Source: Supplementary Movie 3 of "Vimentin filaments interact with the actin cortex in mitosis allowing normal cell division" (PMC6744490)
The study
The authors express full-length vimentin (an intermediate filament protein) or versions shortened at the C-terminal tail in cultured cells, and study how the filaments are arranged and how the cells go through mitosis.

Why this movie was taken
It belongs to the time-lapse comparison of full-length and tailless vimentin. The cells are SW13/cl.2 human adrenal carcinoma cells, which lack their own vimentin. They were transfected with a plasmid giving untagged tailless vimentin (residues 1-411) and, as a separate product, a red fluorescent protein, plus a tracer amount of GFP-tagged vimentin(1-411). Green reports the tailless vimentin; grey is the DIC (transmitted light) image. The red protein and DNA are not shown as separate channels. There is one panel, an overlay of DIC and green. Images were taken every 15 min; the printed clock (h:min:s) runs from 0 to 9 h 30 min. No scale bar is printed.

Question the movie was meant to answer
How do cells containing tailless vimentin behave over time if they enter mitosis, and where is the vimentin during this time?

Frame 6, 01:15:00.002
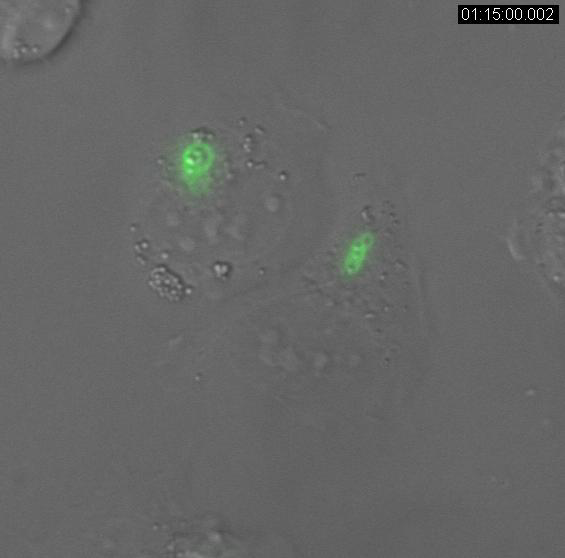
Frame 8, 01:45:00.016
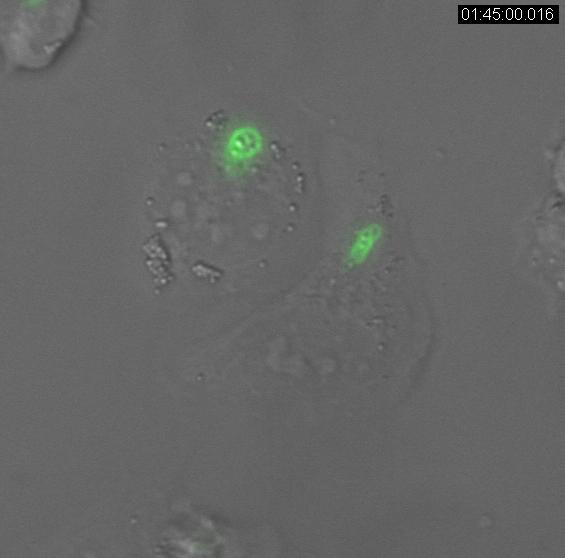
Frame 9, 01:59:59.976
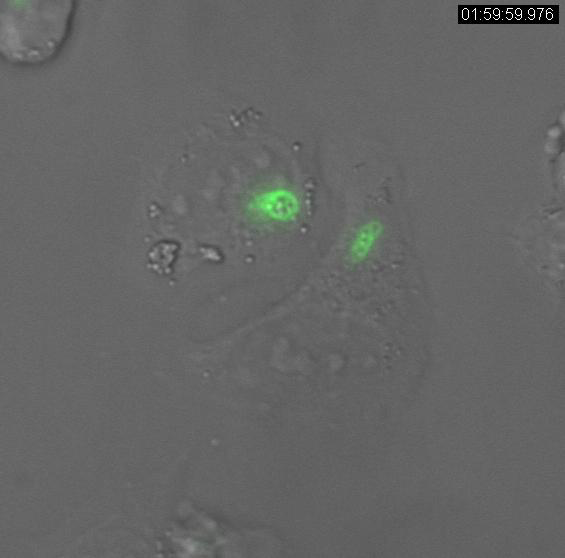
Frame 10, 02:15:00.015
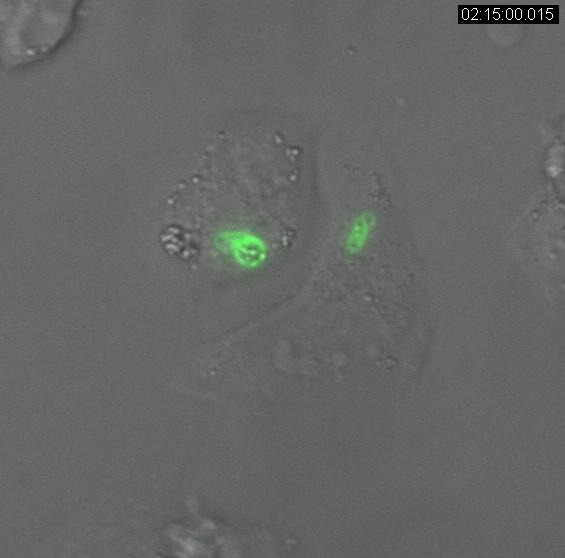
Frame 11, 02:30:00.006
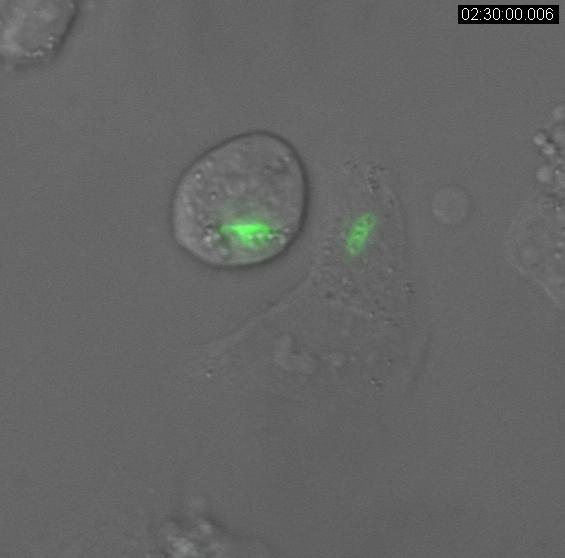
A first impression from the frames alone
The vimentin body's orbit speeds up just before nucleoli disappear. Seen: after slowing between 01:30 and 01:45, the body travels much faster around the nuclear region in the next two intervals, going from one side of the nucleus nearly to the opposite side. Nucleoli can no longer be made out at the end of this burst, and the cell rounds 15 min later. Its tapered end follows the first step but not the second. Known: in other cells dynein is recruited to the nuclear envelope in late G2/prophase, where it helps position centrosomes and nuclei. Inference: the burst may be a mechanical sign of prophase dynein loading or centrosome movement, followed by release from the nucleus as the envelope weakens.

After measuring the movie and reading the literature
Nucleus turns with vimentin clump before cell division
In one cell about to divide, a bright vimentin clump moved round with the turning nucleus for almost two hours, then made its two largest jumps in the last half hour before the cell rounded up, for a reason the movie cannot show.

The cause proposed by the reader, dynein loading or centrosome movement, cannot be tested here: nothing marks motors, centrosomes, microtubules or the envelope. The one available test, whether the nucleus turns with the clump during the burst, did not support it, and the burst was absent in 2 of 2 usable cells elsewhere.

The observation itself is real in the one cell concerned. A clump of tailless vimentin moved 66 and 53 pixels, about 73 and 67 degrees, between frames 8 and 10, against at most 34 pixels and about 40 degrees in any earlier interval. The neighbour's clump moved 3 and 10 pixels, so this is not drift. Nucleoli are visible at frame 9, gone at 10, and the cell is rounding at 11.

What the reader missed is that the nucleus turns as well. From frame 1 to 8 its nucleolar pattern rotates clockwise by 8, 4, 8, 32, 36, 36 and 8 degrees; the clump moves 14, 3, 0, 17, 40, 33 and 18. The steps do not match exactly, but the totals, 132 and 125 degrees, and the slow-fast-slow sequence agree. The neighbour's nucleus does not turn, and the large droplet cluster in the dividing cell hardly moves. So in this cell, up to frame 8, the orbit is mainly a rotating nucleus with its clump. The bundles lying in nuclear folds in Fig. 1 make attachment plausible.

For the burst, pattern matching gives two candidates, a turn of about 130-156 degrees or almost none. Three individual pairs favour the larger turn above their mirror-image null; two others do not; none fits the clump's 73 degrees. Frame 10 has no nucleoli to match. Faster rotation with slip, sliding over the envelope and swirling from retraction all remain open.

In Movie 4 the last steps before rounding were 8-10 pixels. In Movie 11 they were 18-22, when a non-dividing neighbour moved 16 and 8. Bodies in non-rounding cells of Movie 10 also step up to 23 pixels. Only two movies were usable and nuclear turning was not measured in them.

I found no mention of this in the passages read of the paper, supplement text or review file; Fig. 2a shows this cell without comment on motion. Figs 4-9 and the supplementary images were not opened. Prophase nuclear rotation is already stated in PMC10791920, and motor-driven nuclear movement in G2 in PMC2850381. What is left as new is one cell in which a vimentin bundle rides along. Faster imaging with lamin and centrin markers in many cells would decide the rest.

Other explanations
1. Body, perhaps with the centrosome, slides over the envelope in prophase (the reader's dynein idea): 0.3 for the burst. For: timing; registration does not show the nucleus turning at the body's angle. Against: no marker; coupled until frame 8; 0 of 2 usable other cells show it.
2. Retraction or early rounding swirls the cytoplasm: 0.25 for the burst. For: outline retracted at frame 10, round at 11. Against: the largest step comes before clear rounding, and the lower-left droplet cluster stays nearly still.
3. Drift, splice or segmentation error: under 0.03.
4. Ordinary episodic nuclear rotation that falls before mitosis by chance: overlaps with the best explanation, not excluded by one cell; the neighbour nucleus in the same field did not rotate.

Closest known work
Nearest, opened: PMC10791920 states that mitotic rounding allows nuclear rotation during prophase, citing Nunes et al 2020, and that envelope dynein positions centrosomes on the shortest nuclear axis. Same: prophase nuclear rotation. Differs: no vimentin aggregate. Nunes et al 2020 was not found and not opened.
Opened: PMC2850381: BICD2, dynein and kinesin-1 at nuclear pores in G2 move the nucleus and centrosomes; in dynein-depleted U2OS cells movement begins 54 min before envelope breakdown at about 160 nm/min; no evidence for vimentin involvement. Differs: displacement, not rotation.
Opened: PMC10338514: no match for rotation.
Abstracts only: PMC10140047, PMC6400558.
Interphase nuclear rotation driven by dynein is from memory; searches 20, 25, 26, 31, 38 and 40 returned no paper on it.
Left as new: only that a tailless-vimentin bundle travels with the rotating nucleus, in one cell.

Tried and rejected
Stage drift: rejected by the neighbour body and nucleus. Background phase correlation: noisy shifts (up to 16 px at step 1-2) on a nearly featureless field, not relied on. Registration positive control: pairs 2-8 to 7-8 recover the expected angle, 5 of 6 within 5 deg and the other within 11 (stack r 0.54, mirror null 0.32), though for pair 4-8 alone the null (0.48) equals the peak (0.47). For frame 9 the stack is ambiguous (135 deg r 0.427; -10 deg r 0.40; null 0.362). For frame 10 it fails (0.363 against 0.337). Changing disk radius did not settle it. Movie 12 tracking jumped between objects.

